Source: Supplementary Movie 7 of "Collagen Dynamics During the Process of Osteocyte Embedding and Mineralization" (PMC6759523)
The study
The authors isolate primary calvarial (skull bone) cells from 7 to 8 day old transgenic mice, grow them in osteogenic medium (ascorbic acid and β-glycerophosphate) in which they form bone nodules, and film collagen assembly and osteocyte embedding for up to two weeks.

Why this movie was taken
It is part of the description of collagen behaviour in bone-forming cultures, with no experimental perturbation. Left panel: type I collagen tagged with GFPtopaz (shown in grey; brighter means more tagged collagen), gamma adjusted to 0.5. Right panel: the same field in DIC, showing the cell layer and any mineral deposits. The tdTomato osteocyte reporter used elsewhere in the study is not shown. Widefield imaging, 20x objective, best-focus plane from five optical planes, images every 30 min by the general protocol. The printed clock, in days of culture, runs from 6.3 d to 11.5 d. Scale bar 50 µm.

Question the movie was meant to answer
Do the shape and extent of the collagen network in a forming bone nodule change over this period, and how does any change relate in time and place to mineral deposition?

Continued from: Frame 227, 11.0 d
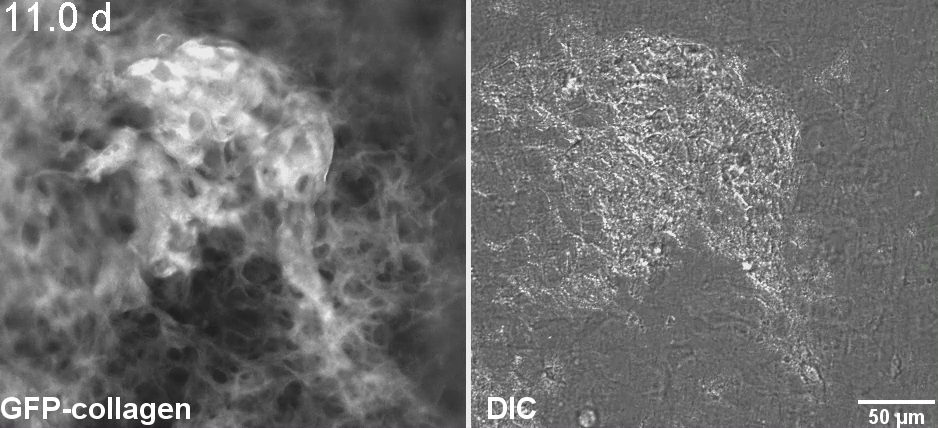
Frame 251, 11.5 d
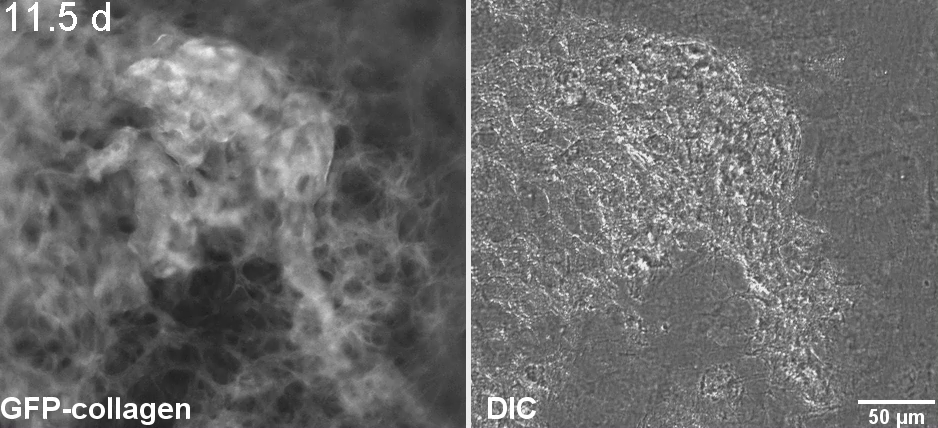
Mineral moves beyond the dense nodule into the looser, later-maturing mesh around it. In DIC, grain spreads from the outer cable into the collagen mesh on its outer side from about 11.1 d and fills in across the sparser matrix beside the core. A separate patch below the hollow, already faintly visible at 11.0 d, grows in place into a ring about 25 µm across, so it is probably a new mineral focus tracing collagen around a cell, though a granular cell remains possible. The hollow's arched border and the lobe's outer edge hardly advance. Across the field, places with more GFP-collagen before mineral appeared have mineralised earlier and the poorest mostly not at all, so collagen supply or age still seems to set the order.

GFP-collagen dims by roughly a fifth to a third in the core, flank and lobe but hardly at all in unmineralised mesh and the hollow, while walls and spaces keep their places. Bleaching would dim the whole field, so light scattered or absorbed by mineral, or lost focus in the thick plate, fits better than collagen loss. Over the whole movie, the network contracts by nearly a fifth in area up to about 9.5 d, then keeps its shape while mineral fills it and matrix builds up around it.

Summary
Osteoblasts assemble a type I collagen scaffold, contract it and only then mineralise it, probably as alkaline phosphatase releases phosphate within maturing matrix. At 6.3 d, dense collagen already surrounds cell-sized spaces, with looser mesh and cables around it. From 6.3 to about 9.5 d the nodule shrinks gradually: core top to flank bottom shortens from about 173 to 149 µm, the lobe compacts from an open mesh, and the tracked nodule loses nearly a fifth of its area, probably through cell traction. A slit beside the lower flank opens by 7.6 d and narrows by 8.4 d within this contraction. Fixed refractile grain, probably mineral, appears over the core at about 9.5 d and along the flank and lobe from 9.7 to 9.9 d. It fills the nodule by 10.3 d, joins by 10.9 d and spreads into looser matrix by 11.5 d. From about 9 d the osteoblasts probably also add matrix around the nodule, including a honeycomb mesh outside the cable. Three sudden field-wide losses of GFP signal, about two days apart, are probably medium changes. Loose cells and debris keep moving above the matrix throughout.

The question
Yes for this nodule. The network's shape changes before mineral: it contracts by about 14% along the core-flank axis up to 9.5 d (compare the 6.3, 8.4 and 9.5 d frames), with only about 1% more afterwards. The first grain appears just as contraction ends. Mineral then starts in the densest, oldest collagen (9.7 to 9.9 d) and reaches sparser mesh later (11.5 d), and places with more GFP-collagen before onset mineralise earlier. The extent of collagen meanwhile increases around the nodule, so remodelling and assembly continue outside mineralised areas. The outer cable doesn't shorten toward the core, so contraction is uneven. The order doesn't show that contraction triggers mineral, or that mineral fixes the shape: contraction was already slow when grain appeared. One field without mineral staining leaves this open.

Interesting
1. Contraction fades just as mineral begins. Compaction may prepare the matrix for mineral, early mineral too faint for DIC may stiffen it, or both may follow cell maturation. I'm confident in the timing, not the cause. Brief myosin inhibition before 9 d should reduce contraction, and would delay or weaken mineral if compaction matters; culture without β-glycerophosphate should let contraction continue if mineral stops it.

2. Mineral stops at an arched border around the hollow, though thin collagen crosses it. Collagen is among the sparsest there, so low scaffold supply may suffice, but matrix age, inhibitors or local cells could add to it. The border is clear but its cause is uncertain. Live calcium-binding dye with maps of alkaline phosphatase and osteopontin could test this.

3. Deposits trace cell-sized loops by 9.9 d, and a separate ring about 25 µm across forms below the hollow by 11.5 d. Some cells might keep their surroundings mineral-free, as forming lacunae would. I'm moderately confident in the rings but not in osteocyte identity. The tdTomato reporter with three-dimensional imaging and mineral dye would test this.

